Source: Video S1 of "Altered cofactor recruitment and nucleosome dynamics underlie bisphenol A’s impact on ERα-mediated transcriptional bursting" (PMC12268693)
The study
The authors use single-molecule imaging and genomics in human MCF-7 breast cancer cells to compare how estradiol (E2) and estrogen-mimicking chemicals such as BPA affect transcription of estrogen-responsive genes.

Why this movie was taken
It is part of the live-cell description of TFF1 transcription under each ligand. Three TFF1 alleles carry 24 MS2 stem loops in the 3′ UTR; MS2 coat protein fused to eGFP (shown in grey) binds the loops in new RNA, so a site of nascent TFF1 transcription appears as a bright spot. Cells were hormone-depleted for 2 days, then given 1 nM E2 for 8 h before imaging. Spinning-disk confocal, 60× objective, maximum projection of 7 planes 0.8 µm apart, one stack every 100 s, 512 frames, 14.2 h; played at 10 frames per second. The view appears to be a crop around one tracked nucleus. About half the frames in the file look like repeats. No scale bar or clock.

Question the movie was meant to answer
When, how often and for how long are the tagged TFF1 alleles transcribed in a single cell under this ligand?

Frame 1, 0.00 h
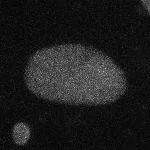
The system is the estrogen response at a single gene in one MCF-7 nucleus. Estradiol diffuses into the cell and binds estrogen receptor α, which occupies estrogen response elements near TFF1 and recruits coactivators, so that RNA polymerase II can initiate. Earlier live imaging of TFF1 showed that this happens in bursts, separated by silent periods that vary widely and can last hours, even with hormone constantly present. As polymerases pass the MS2 repeats in the 3′ UTR, each nascent RNA gathers many coat protein–eGFP molecules, and several RNAs at one allele should outshine the free pool. The spot fades when RNAs are released and no new ones replace them. The experiment asks how often each of three tagged alleles switches on, and for how long.

After 8 h of ligand, this nucleus shows no convincing transcription site. Unbound coat protein fills it, probably held there by a nuclear localization signal, while the cytoplasm is nearly dark. The slightly brighter grains toward one end do not stand clear of the noise. The tagged alleles are therefore silent or producing too little RNA to detect; ligand exposure does not guarantee activity at any instant. The small, round coat-protein-filled body nearby could be a micronucleus or a fragment of another cell.

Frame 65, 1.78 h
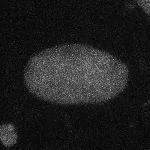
Two tagged TFF1 alleles fire short bursts, and near 1.5 h they overlap, so this nucleus does answer its ligand. The first sits in one half of the nucleus near its long edge. It gives weak points at 0.56–0.61 and 0.72–0.75 h, each held in place for two or three images, as expected if a few polymerases start and finish. A second allele near the opposite nuclear end then fires more strongly, from 1.45 to 1.53 h (about 7 min), far outshining the free coat protein as several nascent RNAs gather at one gene. The first allele relights at 1.53–1.56 h, just as the second fades.

Each spot stays in place over successive images, which favours RNAs tethered to a gene over a drifting RNA or detector event. By 1.78 h both alleles are silent. Polymerases probably initiate in small groups, and each spot fades when their RNAs are released without replacement. The third allele shows no convincing activity. One overlap between two alleles could be chance.

The free pool stays similar, so lack of reporter does not explain the silences. The nucleus rocks and changes outline, probably under cytoskeletal forces. The small body shifts independently and keeps its coat protein, which still does not settle its identity.

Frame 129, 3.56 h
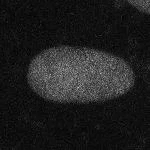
All three tagged TFF1 alleles probably contribute brief bursts, so every copy can respond, though mostly one at a time. The allele near the long edge, in the half away from the end allele, flickers weakly between 2.00 and 2.23 h, as if a few polymerases start without sustained reloading. A third allele, in the nuclear interior between the other two, first shows at 2.37–2.48 h as a weak point. At 2.84–2.87 h the long-edge allele flashes brightly while the end allele gives a weak signal at 2.78–2.84 h, so these two overlap again. The interior allele then fires its first strong burst at 3.26–3.34 h, about 7 min, far outshining the free coat protein. By 3.56 h all are silent.

The weak points fall where strong bursts occur, which supports low nascent RNA number rather than noise. Separate positions, kept as the nucleus rocks, point to three alleles and not one gene moving. Bursts of a few minutes imply small groups of polymerases whose RNAs are released soon after.

The small body moves away from the nucleus and leaves view by about 2.3 h, which favours a piece of another cell over a micronucleus.

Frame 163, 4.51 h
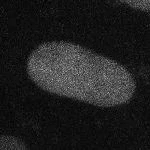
All three tagged TFF1 alleles fire together for a few minutes. The interior allele starts at 4.04 h, the allele near one end joins by 4.09 h, and the allele near the long edge in the other half by 4.15 h, when all three carry nascent RNA. They start one after another, about 3 min apart, which suggests separate initiation events inside a possibly shared permissive state, although one cluster could be chance.

The interior allele lasts longest, about 18 min to 4.32 h, and stays bright in the same place, which fits RNAs tethered to a gene better than a drifting RNA. The end allele is dimmer and clearest for about 7 min, with a weak trace to 4.26 h. The long-edge allele lasts roughly 8–10 min, brightest at 4.20–4.23 h. Their different brightness suggests different numbers of polymerases on each copy, though depth could also contribute.

All are gone by 4.34 h, so initiation had probably stopped some minutes earlier and the last RNAs were cleaved and released. At 4.51 h the nucleus, now tilted, is silent again with its free coat protein unchanged, so the spots did not reflect a change in reporter.

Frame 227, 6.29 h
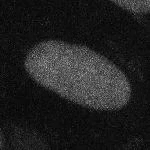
One tagged TFF1 allele, the interior one, does nearly all the work here, firing repeatedly while the other two stay silent. It shines at 4.76–4.84 h for about 7 min, disappears for roughly 15 min, and fires again at 5.12–5.26 h for about 10 min, just as brightly. Both spots sit where this allele fired near 4.1 h, so the same copy has now made three strong bursts in little over an hour. That pattern fits a promoter that stays permissive between groups of polymerases, although chance can also group bursts at one gene.

After 5.26 h the nucleus falls quiet. A single point at the same allele at 6.04 h may be a few RNAs or one bright one; otherwise no convincing site appears up to 6.29 h. The free pool persists, so reporter loss is not the cause. Estrogen receptor binds chromatin only transiently, as do other steroid receptors, with dwell times of seconds (PMC5482060), so a pause this long probably reflects a slower promoter or chromatin state. Because one allele kept firing while the others did nothing, ligand supply to the whole nucleus cannot by itself set when each copy is active.

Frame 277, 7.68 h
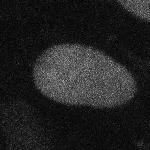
TFF1 stays weakly active, with brief bursts from two alleles separated by silences of up to half an hour. The interior allele fires a modest burst at 6.38–6.46 h, about 7 min. Activity then passes to the allele near one end: faint points at 6.93–6.96 and 7.18 h come before a compact, much brighter spot at 7.35–7.41 h that lasts about 5 min. The faint points may be a few RNAs made before more polymerases loaded the gene, although each nearly returns to background first. No convincing burst comes from the third allele. By 7.68 h all are silent.

Near the same end, the nucleus keeps a broad, slightly brighter patch, clearest at 6.77 and 7.46 h. The patch is too diffuse for RNAs gathered at one gene and probably reflects a thicker region or coat protein gathering in a compartment such as a nucleolus; the end allele's compact spot appears within it and vanishes while it remains.

A dim neighbouring nucleus, low in coat protein or out of focus, gives faint points near 7.2 h and then a clear spot from about 7.35 to 7.5 h, probably a TFF1 burst there. It overlaps the end allele's burst, but two cells firing once cannot show coordination.

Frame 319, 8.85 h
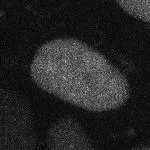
TFF1 enters a busier spell in which all three tagged alleles fire within about half an hour, mostly in turn. The interior allele goes first, at 7.82–7.96 h, for about 10 min. The end allele follows at 8.24–8.30 h, overlapping a weaker burst from the allele near the long edge in the other half, at 8.27–8.35 h. The interior allele gives a weak point again at 8.33–8.35 h, and the end allele refires at 8.52–8.60 h, after a pause of about 13 min. A last weak point at the interior allele, at 8.66–8.69 h, may be a few RNAs. By 8.85 h the nucleus is silent.

The long-edge allele had been without a convincing burst for about four hours, so its silence was long but reversible, while the interior allele never stayed off nearly as long over that period. Copies of the same gene in one nucleus, under the same ligand, therefore keep quite different schedules, which points to slow states set at each allele.

Their clustering here hints at a shared permissive state, such as receptor or coactivator availability, although independent chance firing could also produce it. The free pool stays similar throughout.

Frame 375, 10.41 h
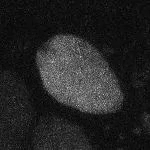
After more than an hour with at most one marginal point, the interior TFF1 allele fires a sustained, two-part episode. It is already strong at 9.88 h and stays bright to 10.05 h, fades for a few minutes, then returns more weakly at 10.13–10.22 h in the same part of the nucleus. The whole episode spans about 20 min. The likely sequence is a group of polymerases whose RNAs are released, followed quickly by a smaller group from a promoter that stays permissive; brief movement out of focus could also hide a site.

The preceding quiet, from 8.69 to 9.88 h with only a doubtful point near the end allele at 9.16 h, is among the longest stretches without a convincing burst from any copy. As the interior allele fades, the allele in the other half gives one bright point at 10.25 h, seen in a single image, so it may be a very brief burst or one bright RNA. All are silent by 10.41 h.

The nucleus develops a shallow, coat-protein-poor notch near one end at 10.41 h, probably a local indentation or thinning as the cell shifts. The rest of its free pool is not reduced, so the spots' loss does not reflect reporter loss.

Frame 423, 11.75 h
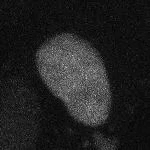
The three tagged TFF1 alleles fire one after another, never together. The allele near one end flickers and brightens at 10.61–10.72 h, about 8 min, beside the coat-protein-poor notch. The interior allele gives a single weak point at 10.97 h and then a clearer burst at 11.28–11.39 h, about 8 min. The allele in the other half flashes at 11.50–11.53 h for only about 3 min. Most are dimmer than the best earlier bursts, so each probably held fewer nascent RNAs, and all are silent by 11.75 h. Separate firing of this kind fits independent initiation at each copy better than a signal shared by the nucleus.

A dim neighbouring nucleus shows a spot of its own at about 10.55–10.64 h, and a weaker one near 11.36 h, probably TFF1 bursts there. The first partly overlaps the end allele's burst.

The notch deepens into a rounded hollow by 10.86 h and is gone by about 11.1 h, which favours a passing indentation, perhaps by an organelle or vacuole. The end allele fired while the notch was present, so this deformation did not prevent transcription. The nucleus then turns and bends inward along one flank, probably under cytoskeletal or neighbour-cell forces.

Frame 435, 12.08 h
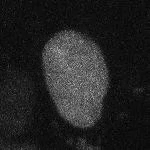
Two tagged TFF1 alleles fire overlapping bursts and are both dark again within about 20 minutes. The interior allele makes a weak start at 11.81–11.83 h, is undetectable by 11.89 h, then shines strongly from 11.94 to 12.03 h, about 7 min. One explanation is a few early RNAs released before a new group of polymerases arrived. The allele near the nuclear end appears at 11.86 h, reaches its brightest at about 11.92 h as RNAs probably accumulate, and stays bright to 12.03 h, giving a burst of about 13 min. This is the brightest spot so far, so this copy probably carries its largest load of polymerases. The third allele stays silent.

The interior spot is lost by 12.06 h, while the end spot dims there and is gone by 12.08 h. Initiation at both probably stopped some minutes earlier and the last RNAs were then released. A shared focus shift is possible, since a diffuse brighter patch remains near the end site, but the end allele stayed bright through the interior allele's earlier gap, which shows that the two can switch separately. Staggered onsets favour separate triggers, while the overlap allows a shared permissive state.

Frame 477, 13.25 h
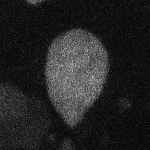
TFF1 stays in an active phase led by the allele near one nuclear end, which refires after only minutes. It is dark for about 5 min after 12.06 h, relights at 12.17 h and shines strongly to 12.31 h, about 10 min. The gap is short enough that one permissive period may contain both bursts, though a brief shift out of focus could also explain it. After roughly half an hour of silence the same allele returns at 12.81 h and flickers weakly to 13.03 h, as if polymerases arrive a few at a time without fully reloading the gene. The interior allele then fires at 13.06–13.11 h, about 5 min, just as the end allele fades. The third allele makes no convincing spot. By 13.25 h the nucleus is quiet again.

Repeated firing at one site suggests a promoter that stays permissive between initiation episodes, although chance remains possible.

One end of the nucleus narrows into a teardrop, probably under cytoskeletal tension or crowding by a neighbouring cell. The coat-protein signal rises by nearly a tenth, mostly in the last half hour as the nucleus narrows, which may be packing into a smaller or thicker outline. That is far too little to produce compact spots.

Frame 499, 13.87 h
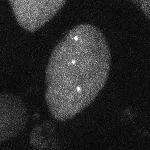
All three tagged TFF1 alleles fire together again, and far more strongly than in their earlier brief overlap near 4.2 h. Two short starts come first: the end allele at 13.31–13.36 h and the interior allele at 13.42–13.45 h, each gone within minutes. Then the end allele lights up at 13.59 h, the allele in the other half at 13.62 h and the interior allele at 13.70 h, and all three remain bright at 13.87 h, as expected for tethered nascent RNAs. The first two have been active for about 15 min and the third for about 10.

All three turn on within about 7 min, after an hour in which only the end and interior alleles had been active in turn. The other-half allele had made no convincing burst for two hours. This is the best hint yet of a shared permissive state, perhaps in receptor or coactivator availability, although chance could still align them.

The nucleus also broadens out of its teardrop shape and a neighbouring nucleus moves close to the end allele's side, so a change of focus could exaggerate the synchrony. The free pool stays level from 13.3 h, so more reporter does not explain the spots.

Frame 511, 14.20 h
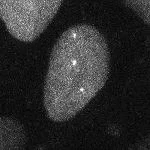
All three tagged TFF1 alleles are active again as the movie ends, after two of them paused for minutes. The allele nearest one nuclear end dims and recovers but is detected in every image since 13.59 h, so its active period has lasted at least 38 min, the longest in this movie. The interior allele fades at 13.95 h, is undetectable from 13.98 to 14.06 h and returns brightly by 14.09 h. The allele in the other half stays bright to 13.98 h, is lost at 14.00–14.03 h, and is back weakly at 14.06 h and fully by 14.09 h.

Returning in the same places, these alleles probably released their RNAs and quickly began new rounds of initiation from promoters that stayed permissive. Their pauses start at different times but end nearly together. Because the end allele continued while both were dark, a uniform focus shift is unlikely, although tilt could hide individual sites. The pattern suggests allele-specific initiation within a possibly shared active period.

Final burst lengths are cut off by the movie's end. Activity this sustained, with three copies on at once for most of half an hour, differs sharply from the bursts of a few minutes that filled the earlier hours.

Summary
Ligand-bound estrogen receptor α helps RNA polymerase II start at TFF1, and each allele becomes visible when nascent MS2 RNAs gather coat protein–eGFP. In this nucleus three sites keep fixed relative positions, one near an end, one in the interior and one in the other half, and fire in short, irregular bursts despite the ligand. None was active at 0.00 h, already 8 h into treatment. Weak and strong bursts from the end and other-half alleles followed from 0.56 h, and the interior allele joined by 2.4 h. All three overlapped briefly near 4.15 h. The interior allele then fired alone at 4.76 and 5.12 h. No long shutdown followed: bursts came at 6.38, 7.35, 7.82, 8.24 and 8.52 h. The longest wholly quiet stretches lasted little more than an hour, with at most one doubtful point in each. After separate bursts from 9.88 to 11.53 h, firing became denser from 11.8 h, and all three were active together for most of 13.70–14.20 h. The free coat protein signal rose only gradually, by about a quarter, so reporter loss does not explain the silences. Promoters probably switch between permissive and slow inactive states, with repeated initiation while permissive.

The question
Largely answered for this nucleus. When: each allele was on in about 8–11% of images before 11.8 h on average, 19% from 11.8 to 13.55 h and about 80% in the last 40 min. How often: about 40 bursts lasted at least two images, roughly 13 at the end allele, 17 at the interior one and 10 in the other half; weak ones make the count approximate. Silences between them were typically 20–60 min, and about 4 h for the other-half allele (4.29–8.27 h). How long: typically 7 min, from 3 min to about 18 min before the final phase, and at least 38 min for the end allele, cut off at 14.20 h. Another study of tagged TFF1 under estradiol found a median active time of 6.67 min and, in high-expressing cells, a median silence of 43 min (PMC12458927). The images at 4.18, 5.20, 7.38, 10.00, 11.92 and 13.87 h are strong evidence. One nucleus, with the ligand's identity uncertain, cannot show a ligand effect.

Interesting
1. The alleles may share a permissive period, but only at the end. All three turned on within about 7 min near 13.6 h. Over the whole movie they overlapped far more than when their records were shifted at random, yet before 13.5 h the overlap was not clearly above chance. Receptor or coactivator supply could rise late for the whole nucleus. Confidence is low to moderate. Test: measure allele correlation in many nuclei while imaging tagged receptor.

2. One active period may contain several initiation rounds. Two sites vanished near 14.0 h and returned in the same places by 14.09 h while the third continued; the end allele also refired about 5 min after fading at 12.08 h, and the interior one minutes after 10.05 h. Confidence is moderate, since tilt could hide sites. Test: image faster with finer focal steps and a DNA label marking each allele.

3. Nuclear shape and activity may be linked. The nucleus turned between about 10.5 and 12.2 h, narrowed to about 13.3 h, and all three alleles fired as it broadened again. Force on chromatin could favour firing, but this happened once, coincidence is likely and confidence is low. Test: confine cells or inhibit actomyosin, then measure TFF1 bursting.

